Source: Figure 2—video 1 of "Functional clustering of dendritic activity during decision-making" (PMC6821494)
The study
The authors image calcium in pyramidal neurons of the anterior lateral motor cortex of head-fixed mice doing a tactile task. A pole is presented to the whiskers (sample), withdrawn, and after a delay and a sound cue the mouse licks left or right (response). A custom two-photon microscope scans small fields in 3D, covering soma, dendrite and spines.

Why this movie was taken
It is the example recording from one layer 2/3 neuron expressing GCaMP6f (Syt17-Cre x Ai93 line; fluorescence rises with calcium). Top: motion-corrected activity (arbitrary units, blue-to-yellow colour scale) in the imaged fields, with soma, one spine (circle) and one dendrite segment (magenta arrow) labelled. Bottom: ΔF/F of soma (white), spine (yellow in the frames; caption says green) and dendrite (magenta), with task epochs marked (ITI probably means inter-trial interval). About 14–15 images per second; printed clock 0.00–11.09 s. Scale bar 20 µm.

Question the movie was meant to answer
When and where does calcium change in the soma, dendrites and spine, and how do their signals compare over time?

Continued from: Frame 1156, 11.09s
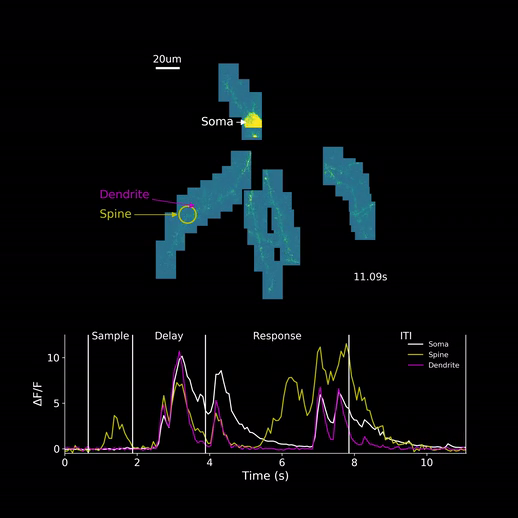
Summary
This layer 2/3 pyramidal neuron shows two kinds of calcium event: local events in one spine, probably calcium entering through glutamate-opened NMDA receptors, and cell-wide events, probably back-propagating spikes opening voltage-gated channels. The spine acts alone during the sample, from about 1.0 to 1.85 s (peak 3.6 ΔF/F near 1.4 s). In the delay, soma, shaft and spine rise together from about 2.5 s, peaking near 2.74 and 3.2 s, and again early in the response, near 4.2–4.3 s. The shaft clears quickly, whereas the soma's calcium lingers, probably because of its large volume. From about 5.3 s the spine is active alone again, reaching 7.8 near 6.2–6.3 s. Two cell-wide events follow, near 7.05 and 7.6 s, while local input probably continues and lifts the spine to about 11.5. A small shared event near 8.28 s ends the clear firing. The cell then settles, apart from a small rise near 10.6 s in the soma and, faintly, in its branches, probably one spike or a few. Processes crossing the separate field flash at other times and probably belong to another neuron.

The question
The movie answers this clearly for when and where calcium changes at these three sites, but only partly for why. Spine calcium rises without soma or shaft around 1.44 s and from about 5.4 to 6.8 s, including the 6.05 s frame. All three sites rise together around 2.59–3.60, 4.18 and 6.98–7.6 s, and the 6.98 s frame shows main branches active in every field. Shaft calcium falls fastest after shared events, and somatic calcium lags. Samples about 70 ms apart cannot show where shared events start. Spikes and glutamate were not measured and licks are not shown. The paper's registration example, which appears to be another trial of this same cell, also shows it silent in the sample and firing from about 2.5 s, in the delay, but two trials cannot link the events to behaviour.

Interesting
1. The spine-to-shaft ratio changes between shared events: above one at 2.74 s, below one at 3.2 and 4.18 s, well above one after 6.98 s. Synaptic input may add to spike calcium. Confidence is moderate, since indicator nonlinearity and stronger build-up in the shaft during spike trains, as seen in slices (PMC2034355), could contribute. Imaging glutamate and calcium together while evoking spikes, with and without an NMDA receptor blocker, would test this.

2. Puncta on the distal part of the spine's branch keep much of their brightness after firing (3.60 s, 4.90 s, near 8.14 s) when the shaft beside them has dimmed. They stay near rest at 1.44 and 6.05 s, when the circled spine is active alone, so they do not share that input. They could be spines with their own input during firing, or spines that clear calcium slowly; slices, where spines clear faster than dendrites (PMC2034355), favour input. Confidence is moderate that they outlast their shaft and low on the cause. Traces from many spines over many trials would show whether they are ever active without spikes.

3. The oblique processes bright in the separate field at 0.00 s, near 0.8 and 1.15 s and at 4.54 s are the same ones each time. They flash as a unit while this cell's branches are quiet or fading, and stay dark in every cell-wide event, including 6.98 s. The registration example shows the same split. They very probably belong to another neuron; confidence is high. A calcium-insensitive second marker with full tracing would confirm it.

